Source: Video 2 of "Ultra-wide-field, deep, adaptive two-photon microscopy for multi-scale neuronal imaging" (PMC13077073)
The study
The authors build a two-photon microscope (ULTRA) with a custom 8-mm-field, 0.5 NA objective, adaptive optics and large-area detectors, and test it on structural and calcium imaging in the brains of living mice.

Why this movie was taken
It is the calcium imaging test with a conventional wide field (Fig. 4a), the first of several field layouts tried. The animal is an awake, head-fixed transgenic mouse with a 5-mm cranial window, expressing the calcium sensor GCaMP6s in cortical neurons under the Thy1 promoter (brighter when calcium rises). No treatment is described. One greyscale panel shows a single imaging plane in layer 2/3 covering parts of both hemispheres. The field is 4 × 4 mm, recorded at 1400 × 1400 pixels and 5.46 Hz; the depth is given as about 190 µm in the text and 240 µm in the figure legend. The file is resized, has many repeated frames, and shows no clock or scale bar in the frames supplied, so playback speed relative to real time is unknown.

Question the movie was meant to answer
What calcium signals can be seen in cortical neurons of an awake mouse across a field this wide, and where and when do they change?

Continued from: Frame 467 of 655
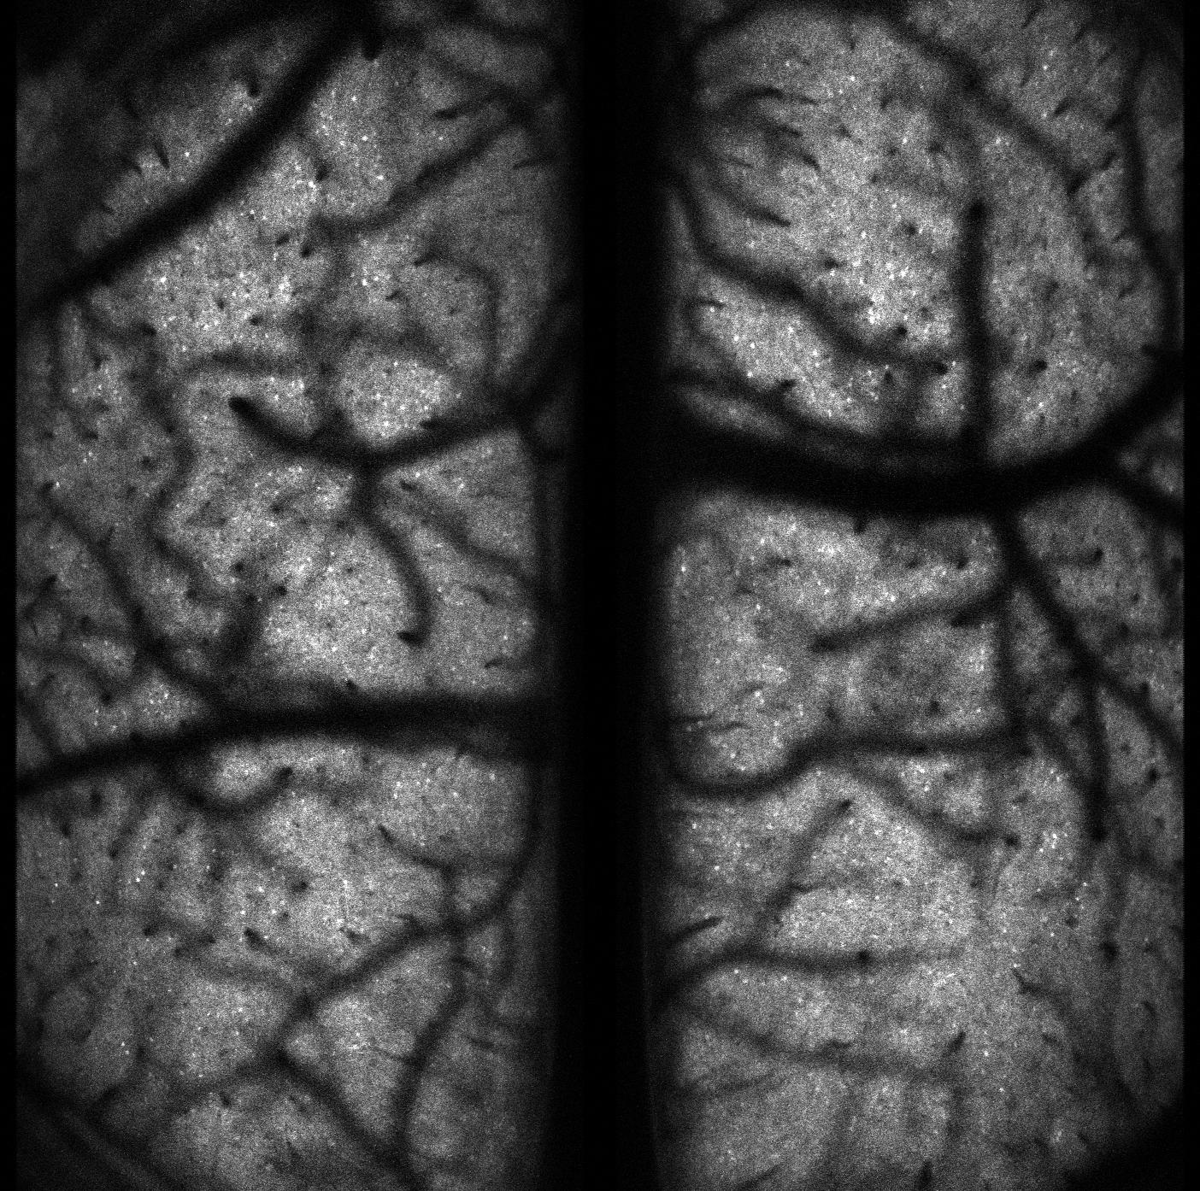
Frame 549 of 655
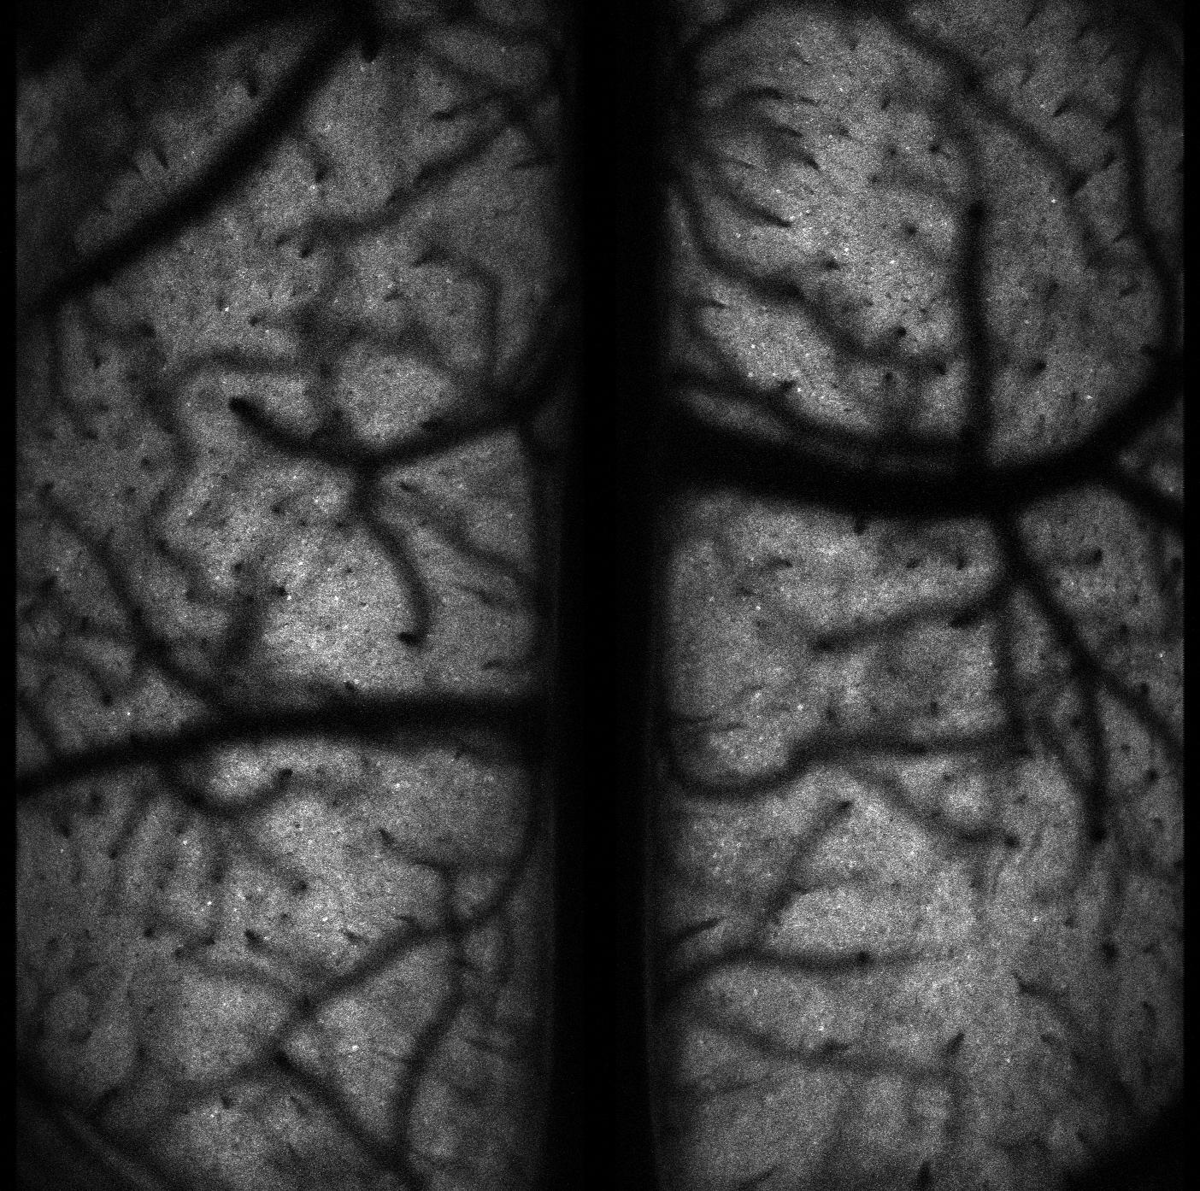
The sixth surge ends, a shorter seventh of similar strength follows, and the cortex then settles into another lull. Calcium first stays high beside the large oblique vessel, around the branching vessel and across the midline, where intermittent stretching of cell bodies shows the brain still moving. Both hemispheres then dim to rest by about frame 491.

The next rise begins near frame 499 and again peaks within two frames: the tissue beside the oblique vessel gains about 55%, that around the branching vessel about 30%, and that across the midline about 30 to 45%, much as in earlier surges. The brain shifts by only about 3 micrometres at this onset, so many cell bodies stay round and sharp. Strong bilateral recruitment therefore does not need a large displacement, and blur or gross focus change cannot produce it. Small jitter still recurs until the fall, so movement or arousal remains a plausible trigger.

As neuropil falls, a scattered set beside the oblique vessel stays bright before fading. These neurons probably fired later or more strongly, leaving more calcium to clear. In the lull only sparse cells stand out, with faint speckling between the branching and transverse vessels; the final frame is already slightly brighter in both hemispheres, which may be the start of another rise.

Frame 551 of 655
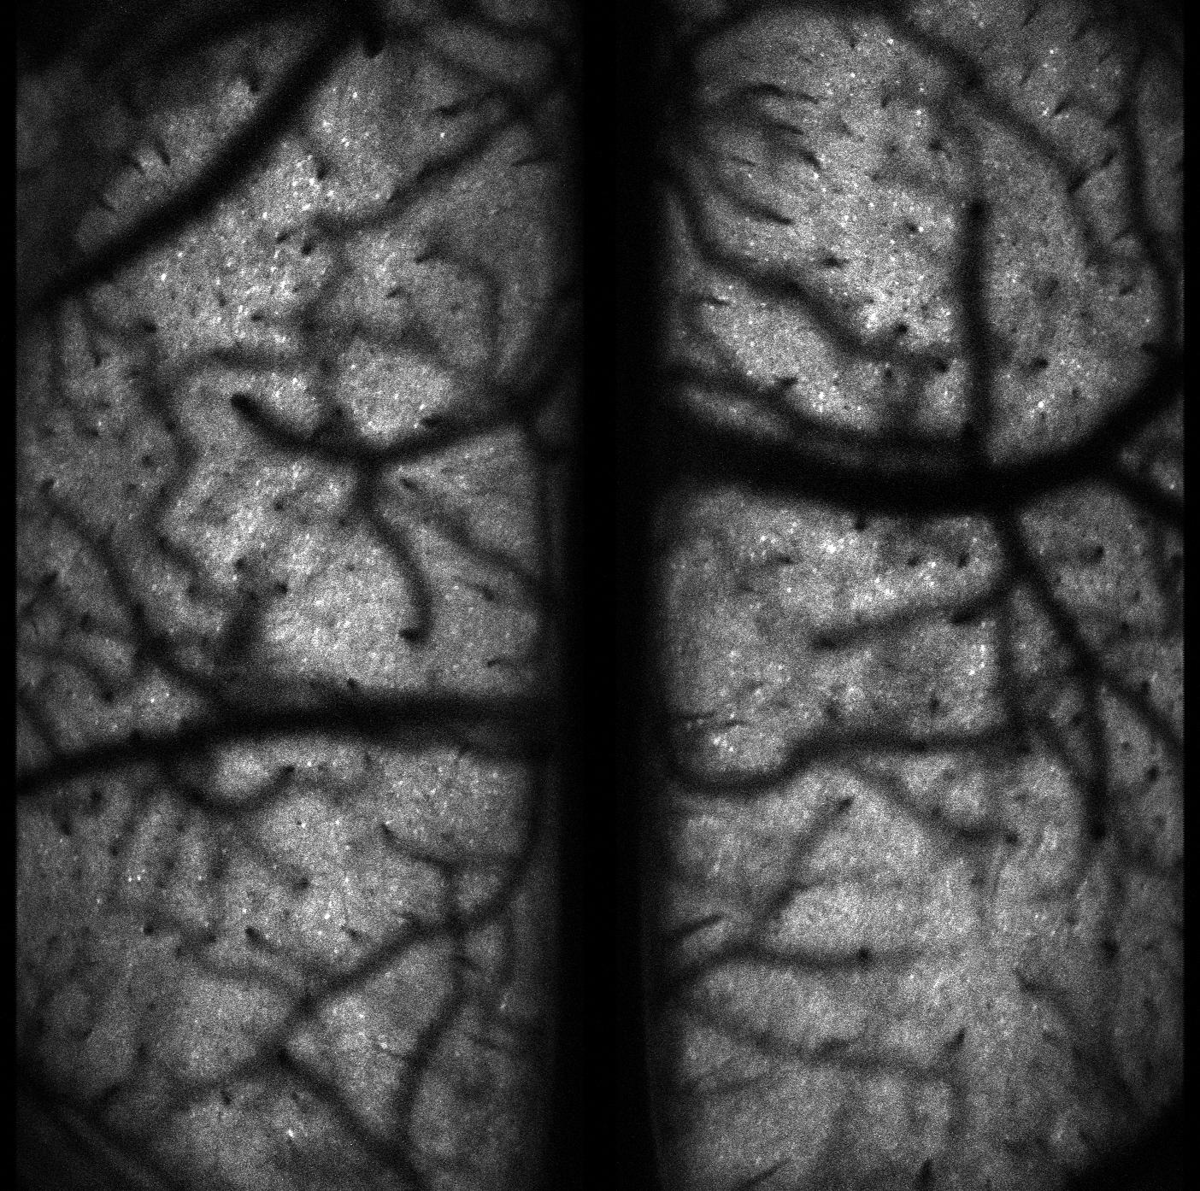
Layer 2/3 neurons leave the lull for an eighth surge. The slight bilateral brightening of the last note becomes a full rise within two movie frames, with no resolvable leader. Cell bodies light up densely beside the large oblique vessel, where the tissue is now about half again as bright as at rest, and around the branching vessel, about 30% brighter. Across the midline they light up on both sides of the broad transverse vessel, extending to more lateral cells. The territory and strength match the earlier surges, so the preceding lull left the network fully responsive.

Cells in the oblique-vessel hemisphere look stretched in one direction, and the brain, almost still through the lull, shifts by about 8 micrometres. This again pairs brain motion with recruitment, and since the seventh surge was about as strong with a smaller shift, the size of the displacement does not set the strength of the response. A movement or arousal drive remains plausible, though no behaviour is recorded.

Beyond the transverse vessel in that hemisphere, neuropil gains only about 10% at first, and several earlier bright cells vanish while a few others appear. That exchange probably reflects blur or a small focus shift, which cannot explain the regional, bilateral gain.

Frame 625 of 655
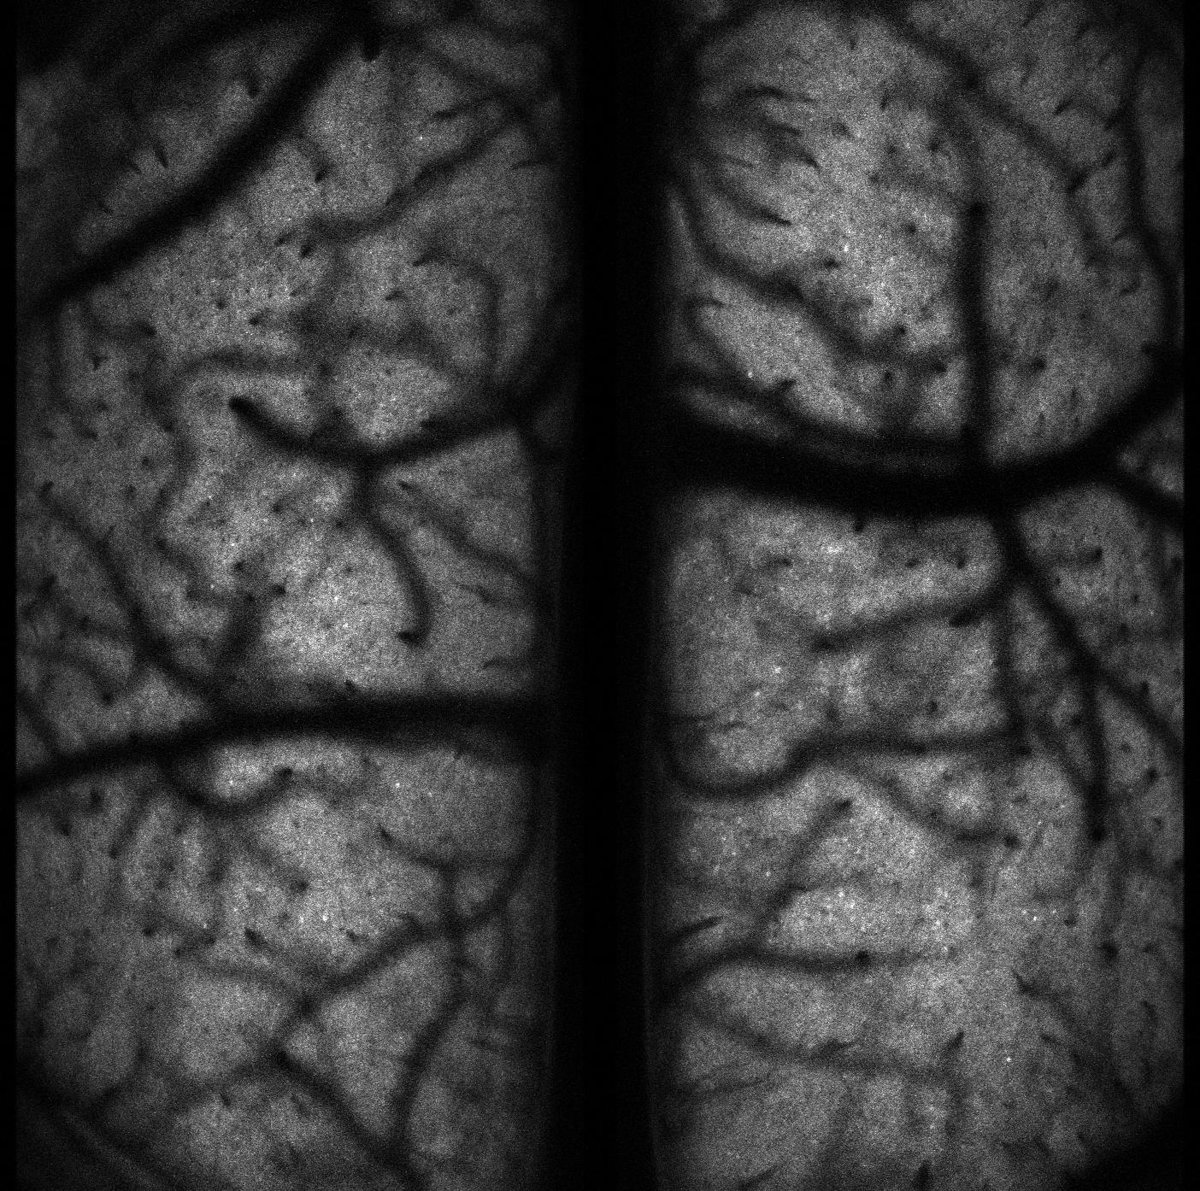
The eighth surge is long and holds a plateau until one shared collapse. Calcium stays high on both sides from the onset to about frame 599, with small rebounds, and the brain jitters throughout. In the largest jolt, near frame 565, the whole texture smears; when it sharpens, the neurons around the branching vessel and beside the oblique vessel are round and still bright. Their brightness therefore comes from activity rather than blur.

The jitter ends near frame 597. Calcium then falls in both hemispheres to its resting level by about frame 605, a collapse as quick as the earlier ones. The tissue beyond the transverse vessels lags slightly. As the neuropil drops, many separate cell bodies beside the oblique vessel stay calcium-rich for a few frames before thinning out, probably because they fired later or more strongly. The weaker neuropil suggests that synchronous input has ended, although lower background and less blur also make cells easier to resolve.

Beyond the transverse vessels, clusters across the midline stand out in the lull. This repeats the earlier pattern and most simply fits steady, sensor-rich cells seen against a darker, stiller background. By the last frame calcium is already rising again by about 5 to 12% in the usual territories.

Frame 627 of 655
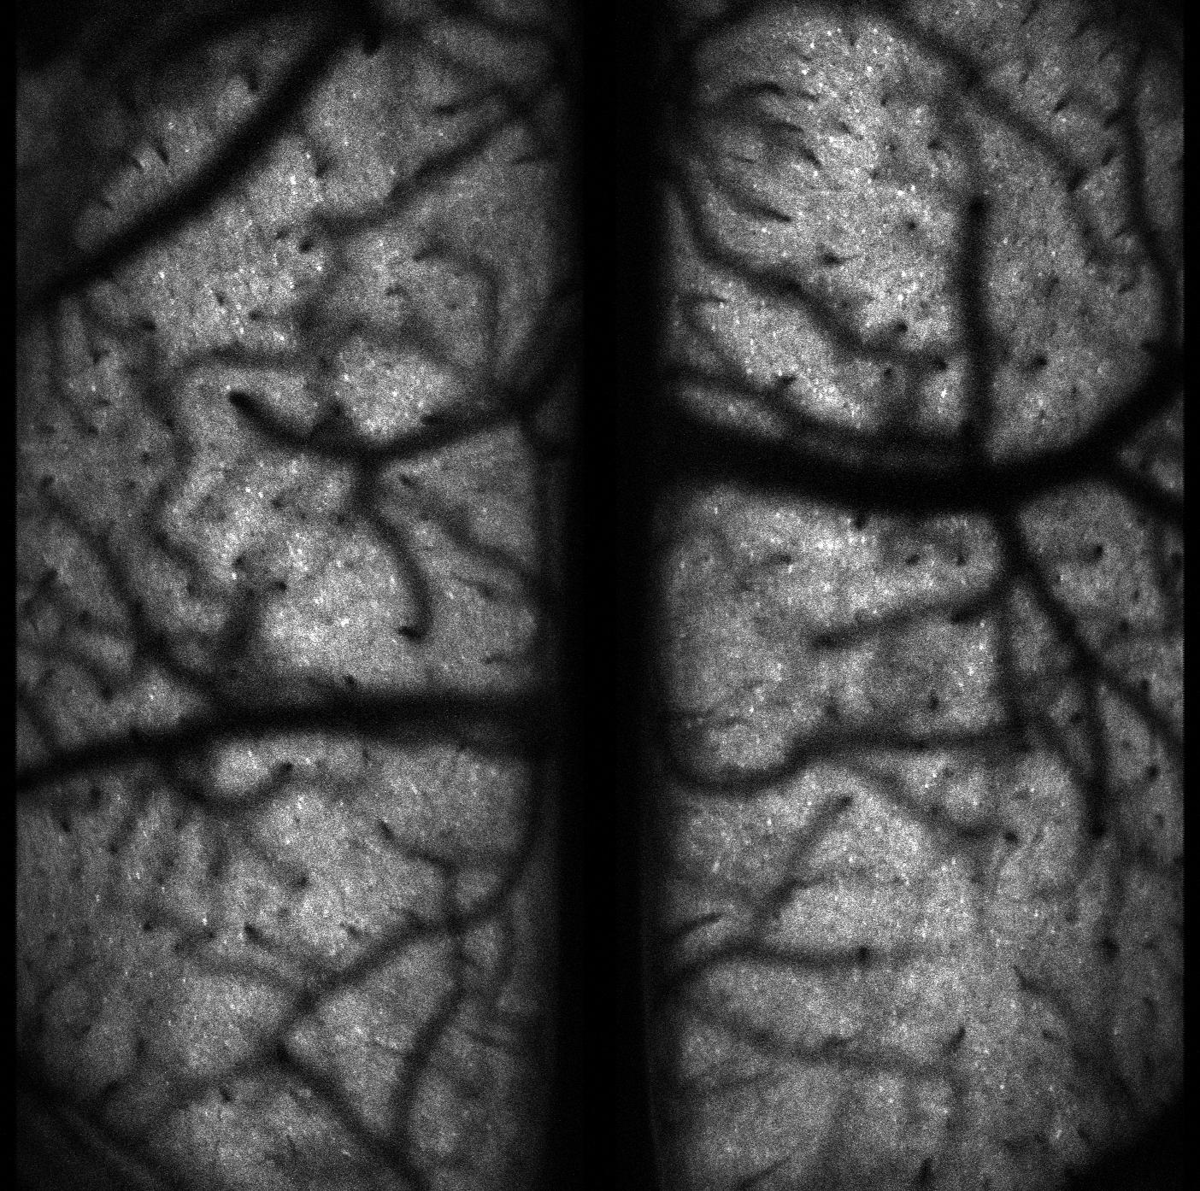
Layer 2/3 neurons leave the quiet phase for a ninth surge. The small rise of the last frame becomes a full one within two movie frames, in both hemispheres and with no resolvable leader. Cell bodies fill in beside the large oblique vessel, where the tissue is now nearly half again as bright as at rest, and around the branching vessel. Across the midline they appear on both sides of the broad transverse vessel, and lateral tissue brightens as strongly as the tissue beside the oblique vessel.

Many cell bodies are slightly stretched. The whole brain has shifted by about 15 micrometres, after a smaller shift in the preceding frame, when the calcium also began to rise. Brain motion and recruitment therefore begin together, fitting a movement or arousal drive.

Beyond the transverse vessels, neuropil changes less, and the clusters across the midline and the pair near the vessel fork lose prominence. GCaMP6s should not clear this fast, so blur, a small focus shift, or a skipped stretch of recording probably explains much of that loss; none easily explains the regional, bilateral gain.

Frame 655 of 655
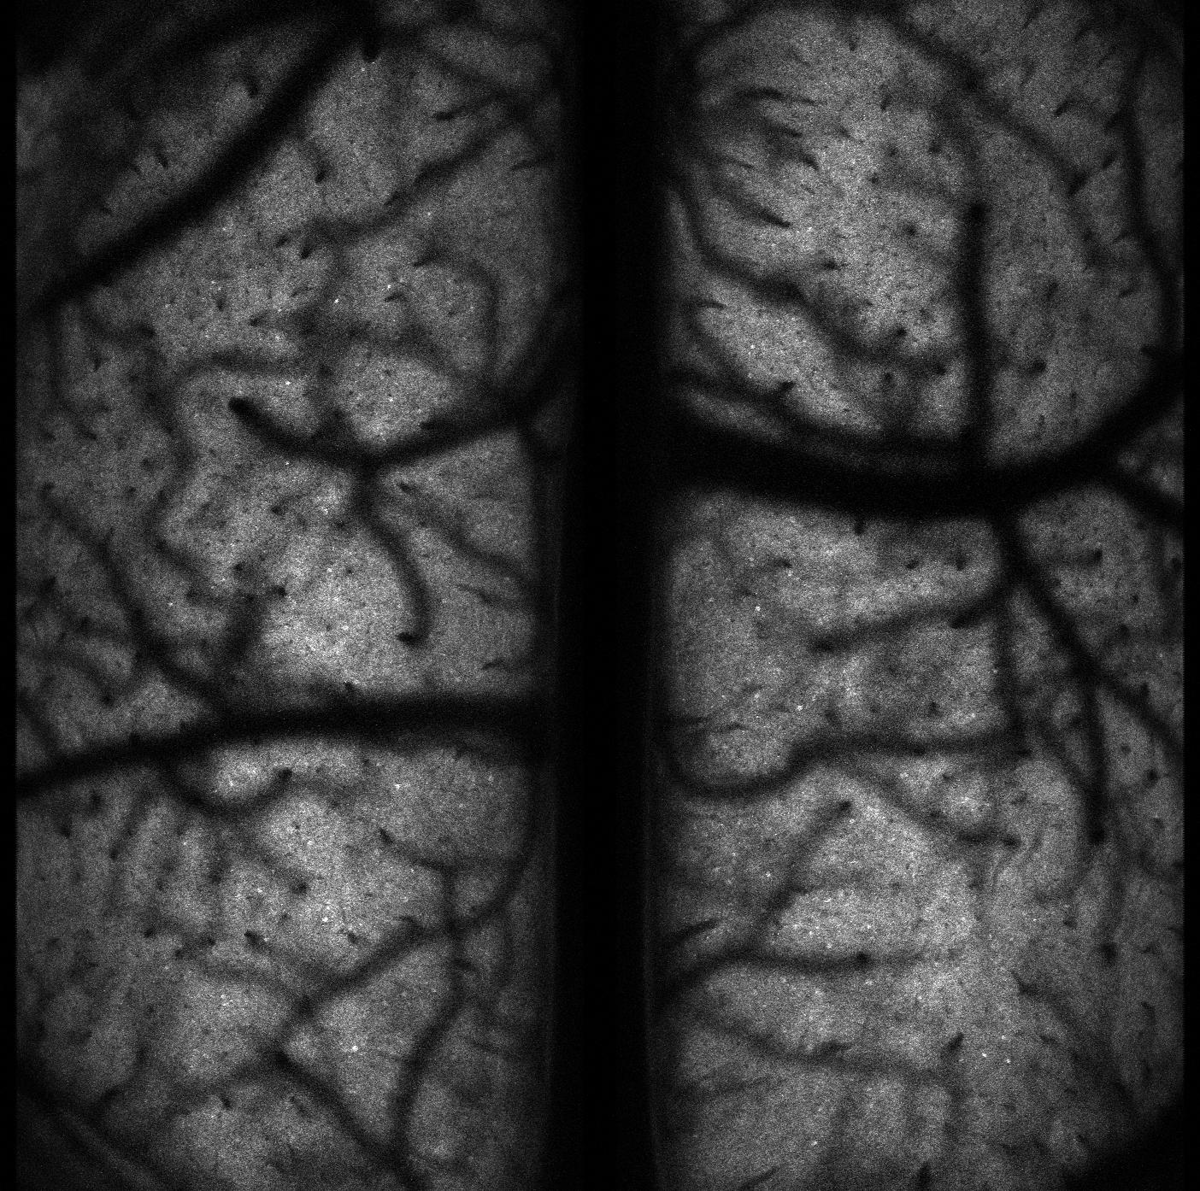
The ninth surge is brief and the recording ends in a lull, completing another cycle of shared recruitment followed by quiet. Calcium dips around frames 635 to 637, rebounds in both hemispheres at about 639, and then collapses to rest by about 645. The island between the curved and broad transverse vessels, bright even at rest, follows the same course as the rest of the recruited territory: its cell bodies look stretched early and again at the rebound, and round between. If any tissue holds out, it is the medial strip beyond the broad transverse vessel, still some 14% above rest when the island and the tissue beside the oblique vessel are nearly dim. Brain jitter ends as the collapse begins, so firing presumably stopped with the shared drive and calcium was cleared.

Beside the oblique vessel, cells thin to a few points. Beyond the transverse vessels, sparse bright cells stand out again, including what appears to be the pair near the vessel fork, consistent with sensor-rich cells seen against a darker, stiller background. The recurring pairing of bilateral calcium with brain motion fits a movement or arousal drive, but without recorded behaviour that remains a guess.

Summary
Calcium enters layer 2/3 neurons when they fire and brightens GCaMP6s; clearance dims it. Over 655 frames (real time unknown), the cortex switched between bilateral surges and a steady quiet level with sparse, local activity. It was already active at frame 1 and went quiet by frame 55. Nine surges followed, beginning near frames 63, 119, 205, 299, 379, 421, 499, 551 and 627; the sixth nearly collapsed around frame 455 before recovering. Each rose in both hemispheres together, usually peaked within a few frames, settled to a lower, fluctuating plateau, and fell to rest over roughly five to ten frames. The gain was largest beside the oblique vessel and laterally across the midline (about 45 to 75% at the peak), smaller around the branching vessel and medially, and smallest, about 15 to 25%, beyond the transverse vessel in the oblique-vessel hemisphere. Brain jitter accompanied every surge and almost vanished in every lull, so a shared arousal or movement drive is plausible but unproven.

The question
The movie answers this partly. Both individual cell bodies and regional neuropil changed calcium signal across two hemispheres: compare the surges at frames 205, 299, 551 and 627 with the lulls at 203, 297, 549 and 655, the last three of the pre-surge frames (297, 549, 625) already showing a slight rise. Every region examined took part, with uneven gain, which argues against a uniform illumination change. Sparse cells also brightened briefly during the lulls, on both sides of the transverse vessels. Timing is only relative: without a clock, and with repeated or possibly skipped frames, neither durations nor which hemisphere led can be measured. Motion and focus shifts make many single-cell changes uncertain, and the causes of the surges and the cortical areas involved remain unidentified.

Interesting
First, brain motion and calcium switched on and off together. Between successive sampled frames (every second frame) the tissue moved about 3 micrometres during surges and 0.2 in lulls; jitter began within about one such step of each onset and stopped as each collapse began. In the fifth surge calcium rose slightly before the first large jolt, and the seventh was as strong as others with only a small shift. In other mice, movement and arousal coordinate neurons across dorsal cortex (PMC11136495), and motor behaviour moves the brain (PMC7318612). Confidence in the association is high, in the cause low. Record running, whisking and pupil size, with a calcium-insensitive fluorophore to correct for motion.

Second, regions differed in time course. Lateral and oblique-vessel tissue overshot at onset and then sagged, while tissue beyond the transverse vessels gained less and often dimmed a frame or more later. Its lull clusters need not be opposing activity, because cells bright in lulls lost contrast during surges on both sides of the transverse vessels. Different inputs or adaptation could explain the time courses, as could scan order or focus. Confidence in the pattern is moderate. Motion-corrected, neuropil-subtracted traces registered to an area map would test it.

Third, scattered cell bodies stayed bright as neuropil fell at the ends of surges (near 521 and 601 to 605), and single cells flickered through the lulls. Shared input may end before local firing does. Confidence is moderate in the pattern, low in the mechanism. Faster imaging with separate axonal and somatic sensors, plus callosal silencing, could test it.

